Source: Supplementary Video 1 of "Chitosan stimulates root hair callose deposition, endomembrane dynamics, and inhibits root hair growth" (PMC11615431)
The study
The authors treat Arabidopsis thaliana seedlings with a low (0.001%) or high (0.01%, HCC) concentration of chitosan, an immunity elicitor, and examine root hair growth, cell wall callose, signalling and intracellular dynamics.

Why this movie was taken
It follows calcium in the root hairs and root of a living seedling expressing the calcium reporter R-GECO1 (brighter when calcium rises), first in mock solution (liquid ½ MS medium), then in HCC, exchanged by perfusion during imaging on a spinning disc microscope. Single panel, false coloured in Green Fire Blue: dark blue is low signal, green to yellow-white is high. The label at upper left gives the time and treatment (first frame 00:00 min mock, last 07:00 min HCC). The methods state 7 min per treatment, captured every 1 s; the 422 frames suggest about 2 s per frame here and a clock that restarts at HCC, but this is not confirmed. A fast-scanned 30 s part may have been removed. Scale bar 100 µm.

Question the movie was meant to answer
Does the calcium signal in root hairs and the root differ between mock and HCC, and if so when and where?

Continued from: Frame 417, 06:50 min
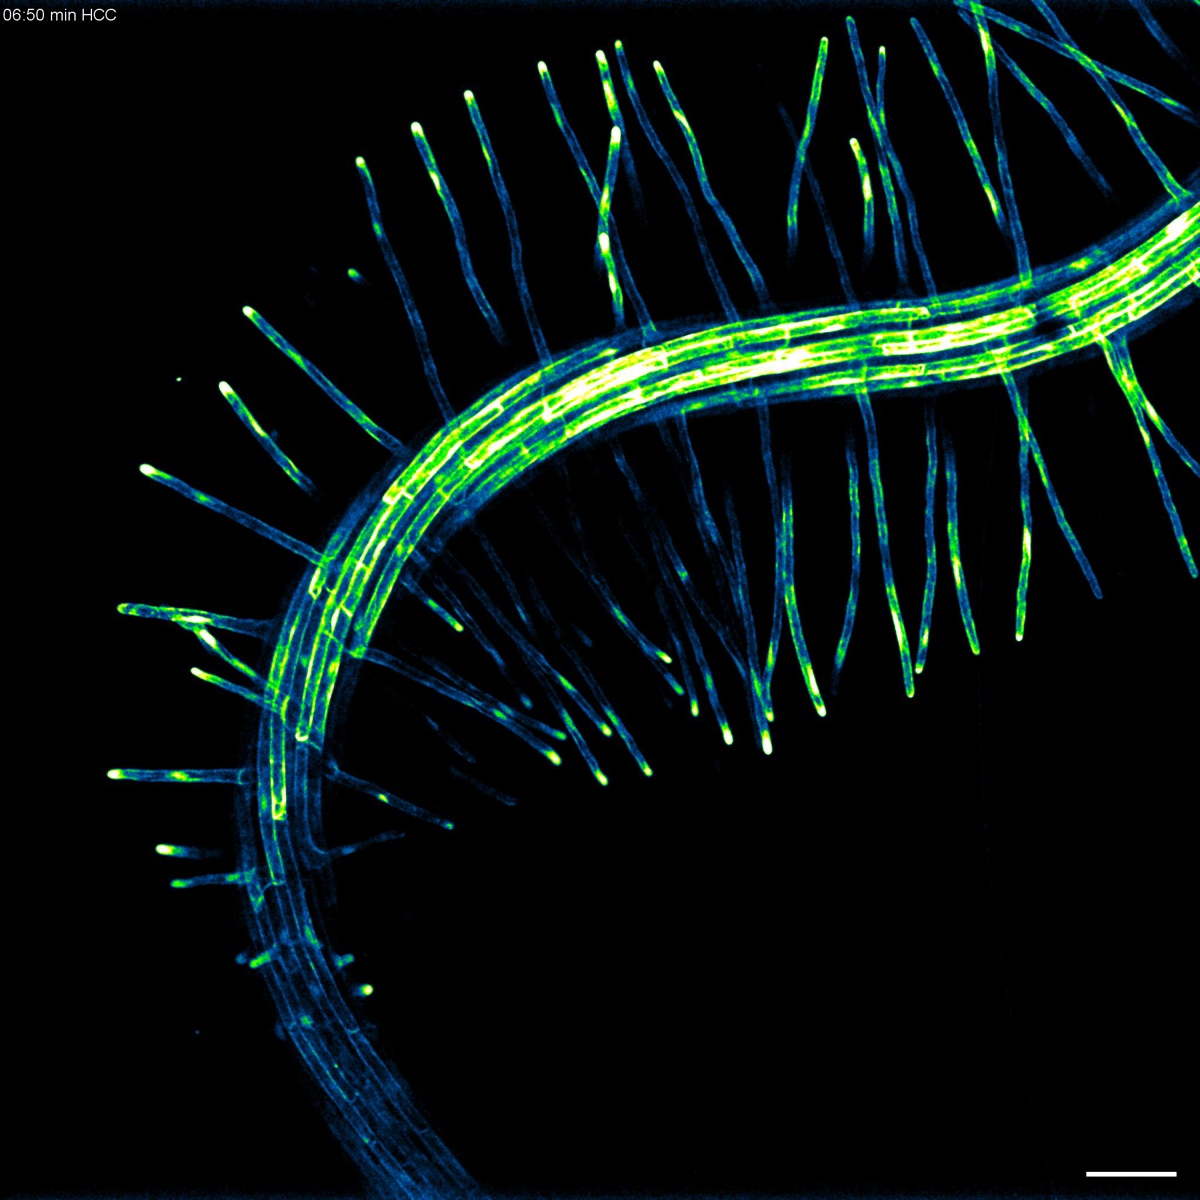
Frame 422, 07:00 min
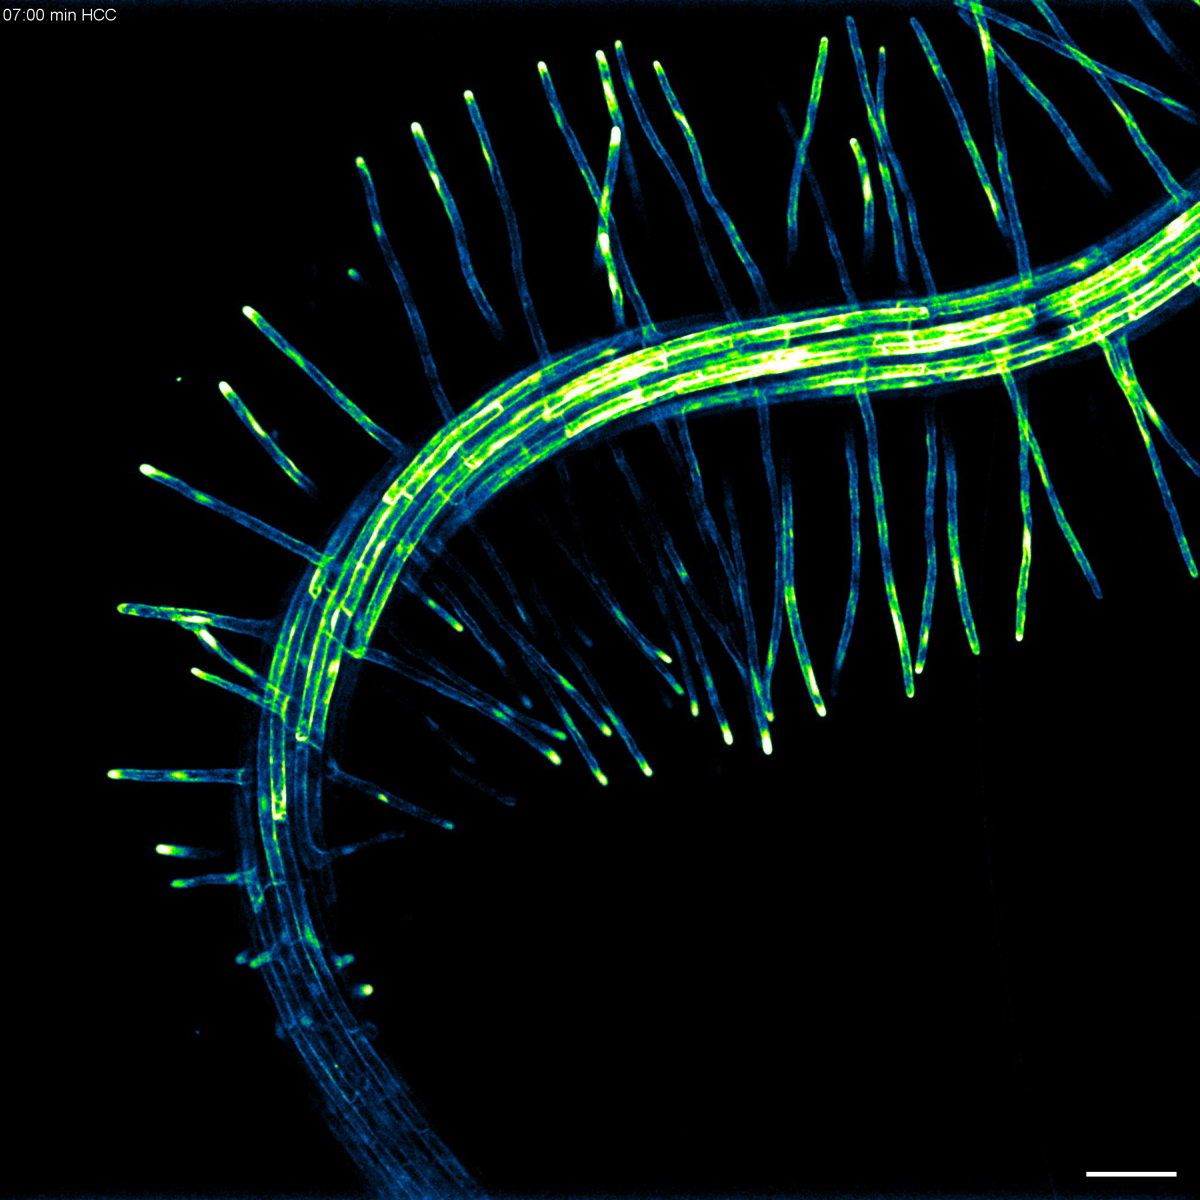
The mature root ends the recording still in a high-calcium state. Over these last 10 s no new cell fires; cells in the bend fade slightly, so clearance there remains much slower than among the youngest hairs, which stay low apart from a few tips.

Many hair apices hold steady caps through frames only 2 s apart, without a clear pulse or advance. Ten seconds is less than half of a mock pulse cycle and too short to test growth, but the same steadiness has lasted for minutes, so tip cycling has largely stopped. Shank patches also stay put; being fixed in mock too, they are probably nuclei or anchored cytoplasm and say little about streaming.

Overall, mock shows local, asynchronous tip pulses with steady growth, whereas HCC brings a brief dimming of the root, sustained tip calcium with growth arrest, and then calcium rises through shanks and successive root cells. The progressive spread favours a response to the treatment over touch, but chitosan itself cannot be separated here from other properties of its solution, such as pH. Recovery remains untested.

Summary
Arabidopsis root hairs grow at their tips, where calcium helps direct secretion and actin. In mock (00:00–07:00), young and mid-length hairs kept tip-focused R-GECO1 signal that pulsed independently, mostly every 25–35 s, while tips advanced at about 0.3–1.2 µm per minute. Root cells showed only brief, isolated rises.

After the switch to HCC, root signal dimmed along its whole length from about 00:24, to roughly three quarters by 01:00, while tips brightened. Mostly between 00:45 and 01:25 the tip pulses fused into steady caps, and nearly all tips had stopped by 01:40. Calcium then ran down short hairs at about 3 µm/s, and root cells near the tip fired from about 01:00–01:20. Activity spread shootward at about 3–4 µm/s, while long, quiet hairs lit from base, tip or both (mostly 01:50–02:40). The mature root joined from about 02:45 in separate patches that nearly merged by 03:58; central files followed from about 04:30. At 07:00 the young zone was well below its peak but above mock, and much of the mature root remained high. Chitosan perception probably opens calcium channels, with local relay and slower clearance in older cells shaping the pattern.

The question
Yes, calcium differs clearly between mock and HCC in this seedling. Mock frames 00:00 and 05:18 show tip caps and a quiet root. At 02:40 HCC, hair shanks and young root cells are high; at 03:58 both flanks of the mature root respond; at 07:00 the central files are high too. Attribution to chitosan is only partly settled: this is one root, mock came first, and no mock-to-mock or solvent exchange is shown. The root-wide dimming suggests that the new solution arrived within seconds everywhere, so the later cell-by-cell order probably belongs to the tissue. The dimming itself could be lower calcium, a pH effect on the indicator or optics. Acidified solution alone can raise cytosolic calcium in Arabidopsis seedlings (PMC6426842), so a pH-matched solvent control matters. R-GECO1 intensity gives relative, not absolute, calcium.

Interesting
1. Tip pulsing and growth stop together. Caps become steady and bright as tips halt, and some older hairs gain caps without elongating. Growth may need the calcium cycle rather than high calcium alone. Arrest and its timing: confident; cause: unsure. Test by tracking tips alongside a secretory vesicle marker, with washout.

2. The root response has several starting sites. Many cells fill shootward from their rootward ends, but patches light ahead of the front, and one mature cell fires from the base of its already bright hair before filling both ways. Pattern: confident; relay: uncertain. Test with a fluorescent tracer, reversed flow, local application to hairs and channel or plasmodesmata mutants.

3. Young cells clear much of their calcium while central mature cells stay high. Clearance may depend on age. Separately, faint streaks that slid along some growing hairs in mock become nearly static, so streaming may have slowed; the bright shank patches were fixed throughout. Recovery difference: confident; streaming: tentative. Test with ratiometric calcium and pH reporters, calcium pump mutants, organelle and nuclear markers, and a viability dye.

